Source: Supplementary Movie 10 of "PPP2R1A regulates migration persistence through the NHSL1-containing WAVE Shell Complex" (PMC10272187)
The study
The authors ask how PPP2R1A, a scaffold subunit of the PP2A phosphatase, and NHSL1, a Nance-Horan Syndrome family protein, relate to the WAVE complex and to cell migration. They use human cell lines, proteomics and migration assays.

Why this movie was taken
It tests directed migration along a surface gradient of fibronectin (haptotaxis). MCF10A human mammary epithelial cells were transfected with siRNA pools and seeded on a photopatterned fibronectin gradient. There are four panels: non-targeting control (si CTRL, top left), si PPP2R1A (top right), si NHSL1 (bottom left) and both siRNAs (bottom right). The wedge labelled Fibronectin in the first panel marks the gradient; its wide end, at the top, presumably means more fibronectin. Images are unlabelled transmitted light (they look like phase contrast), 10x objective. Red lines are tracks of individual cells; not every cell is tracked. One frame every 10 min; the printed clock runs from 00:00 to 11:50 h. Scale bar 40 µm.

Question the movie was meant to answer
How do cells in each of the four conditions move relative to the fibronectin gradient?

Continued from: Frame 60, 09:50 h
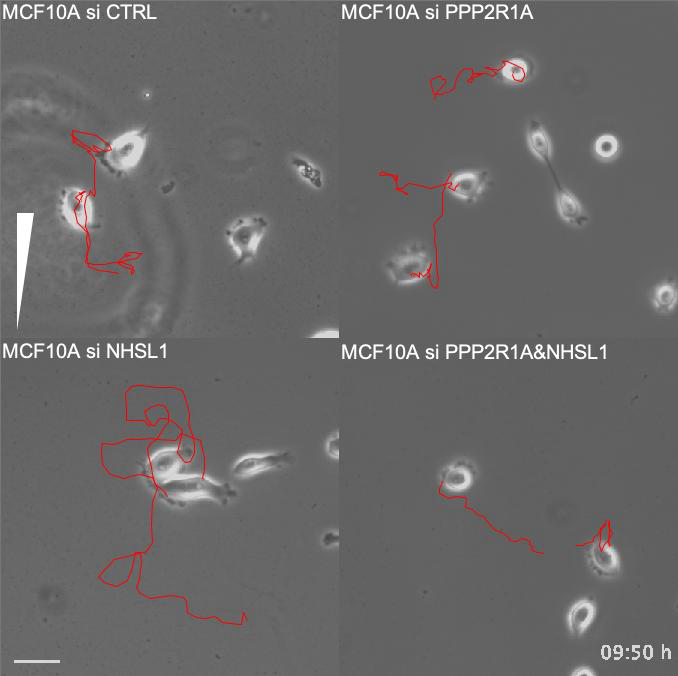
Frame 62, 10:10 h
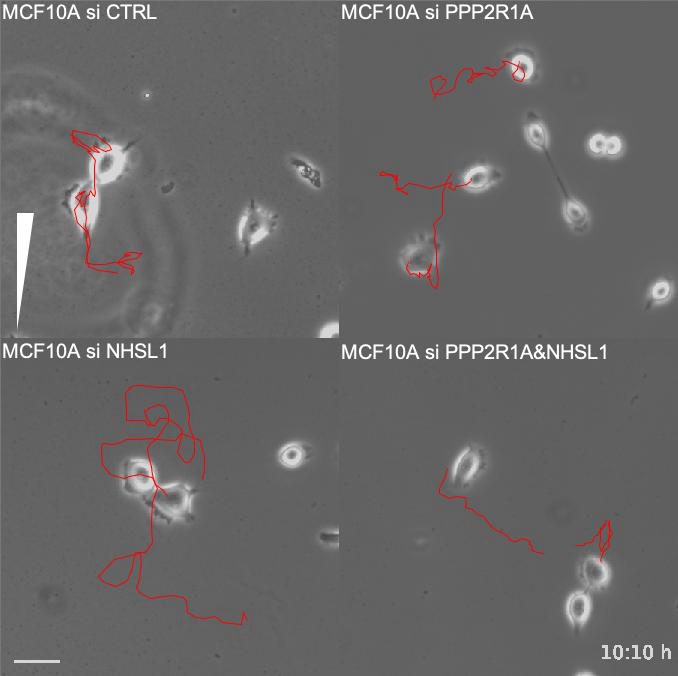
The rounded PPP2R1A-depleted cell proves to be mitotic: it splits into two closely paired daughters by 10:10. It had been round since about 08:20, well over an hour, against roughly 30 min in the control neighbour. Delayed mitosis is one explanation, since PP2A is among the phosphatases that reverse mitotic phosphorylation (PMC4852720). However, the cell that divided beside it at 06:40 was fully round for only about 20 min, so depletion does not lengthen rounding in every cell. This one may simply have lost adhesion before entering mitosis. The siblings from that earlier division pull further apart but stay tethered by a long bridge, some three and a half hours on.

The tracked control cells come into contact as the upper one drops roughly 20 µm obliquely, while the untracked, isolated daughter edges up-gradient.

The lower NHSL1-depleted cell draws out a long tail by 10:00, then releases it and becomes compact, whereas its partner moves about 25 µm sideways. They still touch, with ruffles on free edges, so contact neither repels them quickly nor immobilises them.

The left doubly depleted cell climbs another 10–15 µm; the other descends a similar distance and meets an untracked neighbour. The two tracked PPP2R1A-depleted sisters make only small gains.

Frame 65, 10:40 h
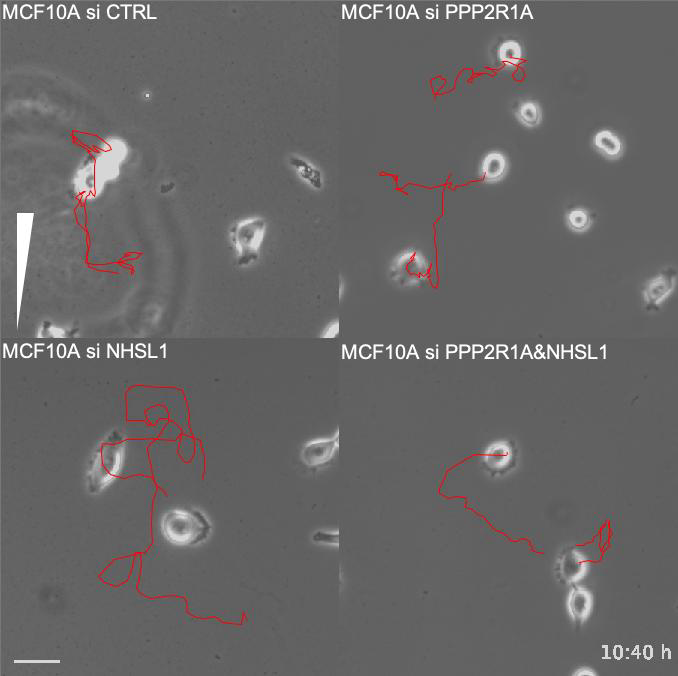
Mitosis now takes the upper control cell out of migration: it is round and free of ruffles at 10:20 and 10:30, then becomes two very bright daughters by 10:40, a rounding phase close to that of the earlier control division. The lower control cell climbs about 20 µm into contact with them. The untracked daughter reverses obliquely down-gradient.

The two NHSL1-depleted cells finally part by 10:30 after roughly an hour in contact, and each polarises away from the other. One stretches along the gradient, ruffling at its fibronectin-rich tip and free flank, and moves about 30 µm sideways. The other drops roughly 25 µm, becoming compact with its ruffles on the side facing away. Contact release is delayed here rather than lost.

The long PPP2R1A-depleted bridge is gone by 10:20; the upper partner climbs about 20 µm. The new daughters nearby remain paired and compact after 30 min, whereas the earlier control daughters flattened within 10. Slow respreading is possible, but PPP2R1A-depleted daughters in this panel were already ruffling by 00:20, so this is not uniform. Two tracked cells gain modest height obliquely.

The left doubly depleted cell turns from climbing to mainly sideways travel, about 28 µm. The right one also moves sideways, ruffling away from its former path.

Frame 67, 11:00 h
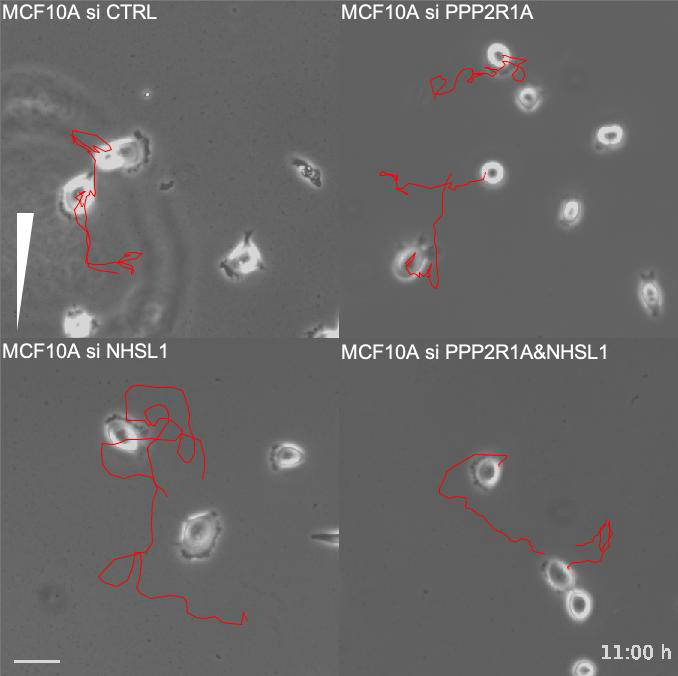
The new control daughters respread almost at once: by 10:50, within 10 min of division, one opens a broad fan of ruffles on its free side, while its sister is still compact against the neighbour. The lower control cell ruffles on the opposite side and has pulled almost clear by 11:00, slipping about 17 µm obliquely down-gradient. Contact inhibition probably directs both sets of ruffles away from the cluster. The untracked daughter drops some 20 µm, ruffling at its lower end while its upper end thins into a tail.

The upper NHSL1-depleted cell moves its ruffles to its fibronectin-rich edge and climbs about 25 µm, so having repolarised by contact it can still take up the gradient. Its former neighbour spreads broadly, with little travel.

The PPP2R1A-depleted cells travel least. The middle tracked one becomes fully round, which may precede mitosis. The pair formed at 10:10 now shows one smooth oval outline with a small ruffle: closely packed daughters are likely, since the 06:40 siblings also merged their outlines before spreading, but a failed cytokinesis cannot be excluded.

Both tracked doubly depleted cells lose height: the left descends about 15 µm behind lower ruffles, while the right drifts obliquely, still touching its neighbour, with few visible ruffles.

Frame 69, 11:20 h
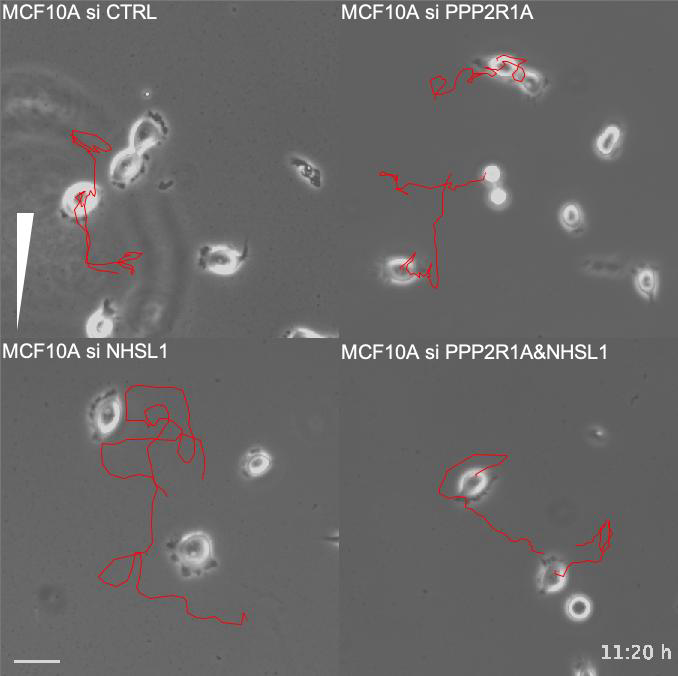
Division now occupies cells in two conditions, with different effects on protrusion. The control daughters from 10:40 stretch into a pair joined at a narrow waist by 11:20, each ruffling on its free end, so they regain motile fronts before they separate. The lower control cell, linked to them by a thin strand at 11:10, is free by 11:20 but round with few ruffles. The untracked daughter instead turns its front across the gradient and travels about 20 µm sideways, its tail still attached behind.

The round middle PPP2R1A-depleted cell also divides, elongating by 11:10 and becoming two by 11:20. It was round for only about half an hour, so depletion neither prevents division nor always slows it, and this stall reflects mitosis rather than a haptotaxis defect. Above, another tracked cell and its neighbour come into contact, with ruffles confined to their outer ends.

The upper NHSL1-depleted cell advances about 20 µm obliquely upward behind a ruffling flank, while the lower drops slightly, protruding at several points.

The left doubly depleted cell descends another 15 µm or so behind lower ruffles. The right one regains ruffles as it frees itself from its round neighbour.

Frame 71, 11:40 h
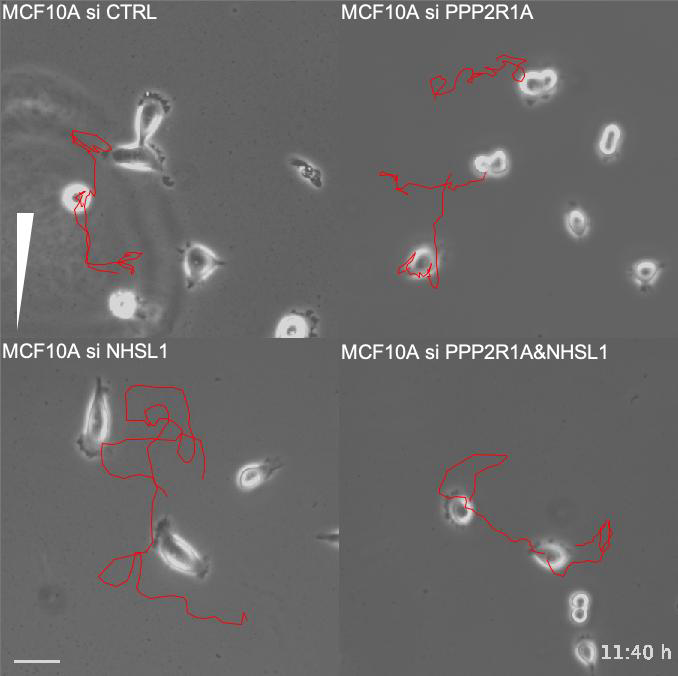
Division again shapes these paths, and daughters regain polarity at different speeds. In the control pair, still joined at a narrow waist, one daughter ruffles at its fibronectin-rich tip while her sister spreads across the gradient, so separating fronts as well as fibronectin probably set their directions. The lower control cell stays round; the untracked daughter replaces her sideways front with three corners and slows.

The PPP2R1A-depleted daughters ruffle by 11:30 but are compact and still paired at 11:40, so they can protrude soon after division without yet sustaining spreading. The contacting pair above also shortens into a tight doublet, probably as adhesions are released.

The upper NHSL1-depleted cell elongates and shifts its ruffles from flank to down-gradient end, thinning above: its up-gradient polarity did not last. The lower one resolves several protrusions into two opposed fronts.

The doubly depleted cells again diverge in heading: the left descends about 25 µm, while the right climbs about 17 µm behind upper ruffles. The latter's round neighbour proves mitotic, dividing by 11:30.

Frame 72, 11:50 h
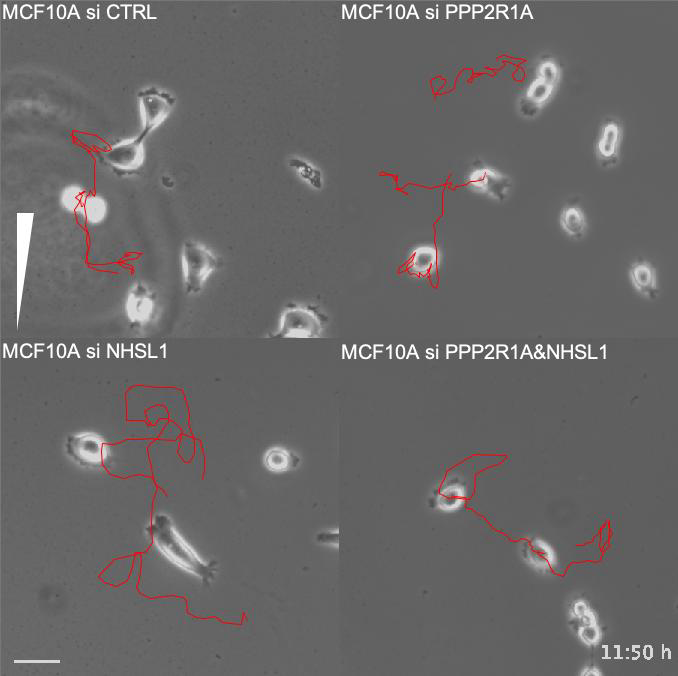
Mitosis takes a control cell out of migration as the movie ends: the round lower cell becomes two bright, unspread daughters, so division, not crowding, explains its recent stall. The earlier control daughters stretch to a thin bridge, ruffling at opposite free ends, and so probably pull apart by crawling.

The PPP2R1A-depleted daughters begin to spread, with ruffles on one side, about 30 min after division. The upper doublet also lengthens again. The upper NHSL1-depleted cell retracts its upper tail, drops roughly 25 µm and ruffles below and sideways; the lower one stretches thinner between opposed fronts. The left doubly depleted cell turns back up about 10 µm, while the right moves mainly sideways.

Over the whole movie, control cells best keep the height they gain. The lower NHSL1-depleted cell climbed higher, roughly 155 µm by 08:00, but has since given back about 100 µm, much of it after its drawn track stopped. Two PPP2R1A-depleted tracks run largely across the gradient and one ends far below its start; the doubly depleted tracks zigzag. This hints at weaker gradient following after depletion, but with so few cells, contacts and divisions, it cannot establish it.

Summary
Haptotaxis depends on integrin–fibronectin adhesion; in other migrating cells this signals through Rac, WAVE and Arp2/3 to push out a lamellipodium. Here, cells in every condition protrude, move and divide. Fibronectin appears to bias which edge keeps ruffling, and neighbours and mitosis override that bias. One control cell climbs from about 01:00. It stalls between opposed fronts near 03:00, but by 04:00 the fibronectin-rich front wins; it divides by 10:40. Its former partner wanders, then climbs after 07:00. NHSL1-depleted cells build broad fronts and climb far, but with loops, reversals and contact-driven turns. One PPP2R1A-depleted daughter runs about 90 µm down-gradient between 04:00 and 05:10, while two other tracked cells move mainly sideways. A doubly depleted cell climbs about 55 µm before dividing by 03:00; its tracked daughters later zigzag, mostly sideways. Mitosis interrupts migration in all four panels; the lower control cell divides by 11:50, so its late stall is not a steering failure.

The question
Partly. By 08:10 both control tracks have climbed, roughly 65–110 µm, and control cells largely keep that height to the end. The lower NHSL1-depleted cell climbs higher, about 155 µm by 08:00, but ends only about 60 µm up; what differs is directness and holding ground, not the ability to climb. The drawn control and NHSL1 tracks stop between 08:00 and 09:50, so later descents are missing from the lines. Two PPP2R1A tracks run mostly across the gradient and one ends about 115 µm below its start. One doubly depleted track gains about 50 µm obliquely, the other almost nothing, but their mother had already climbed before tracking began. This suggests weaker or less direct gradient following after depletion, especially of PPP2R1A, with no additive effect visible. In the paper's random-migration movies (Supplementary Movies 1 and 9), PPP2R1A-depleted cells also stay compact and wander locally, so poor persistence could weaken the climb without any defect in sensing. Two or three tracks per condition, unequal durations, contacts and divisions prevent a firm conclusion.

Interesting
First, the second control cell climbs almost exactly along the path its partner took some six hours earlier (overlapping tracks, 08:10). It may follow deposited matrix or altered fibronectin, though local patterning or chance could explain it. Confidence is low. Imaging labelled fibronectin and newly secreted matrix, and testing path overlap on uniform fibronectin, would distinguish these.

Second, NHSL1-depleted cells still repolarise after contact, parting within about 20 min at 06:40 but only after about an hour by 10:30. Contact inhibition probably survives depletion, with variable release. Confidence is moderate that they repolarise, low that release is abnormal. Many scored collisions with Rac and cadherin reporters would test it.

Third, the PPP2R1A-depleted cell's straight down-gradient run suggests that persistence and gradient reading can separate. Confidence is low: it is one cell, running past its sister. Comparing persistence and up-gradient bias in isolated cells on uniform and graded fibronectin, with siRNA-resistant rescue, would test this.

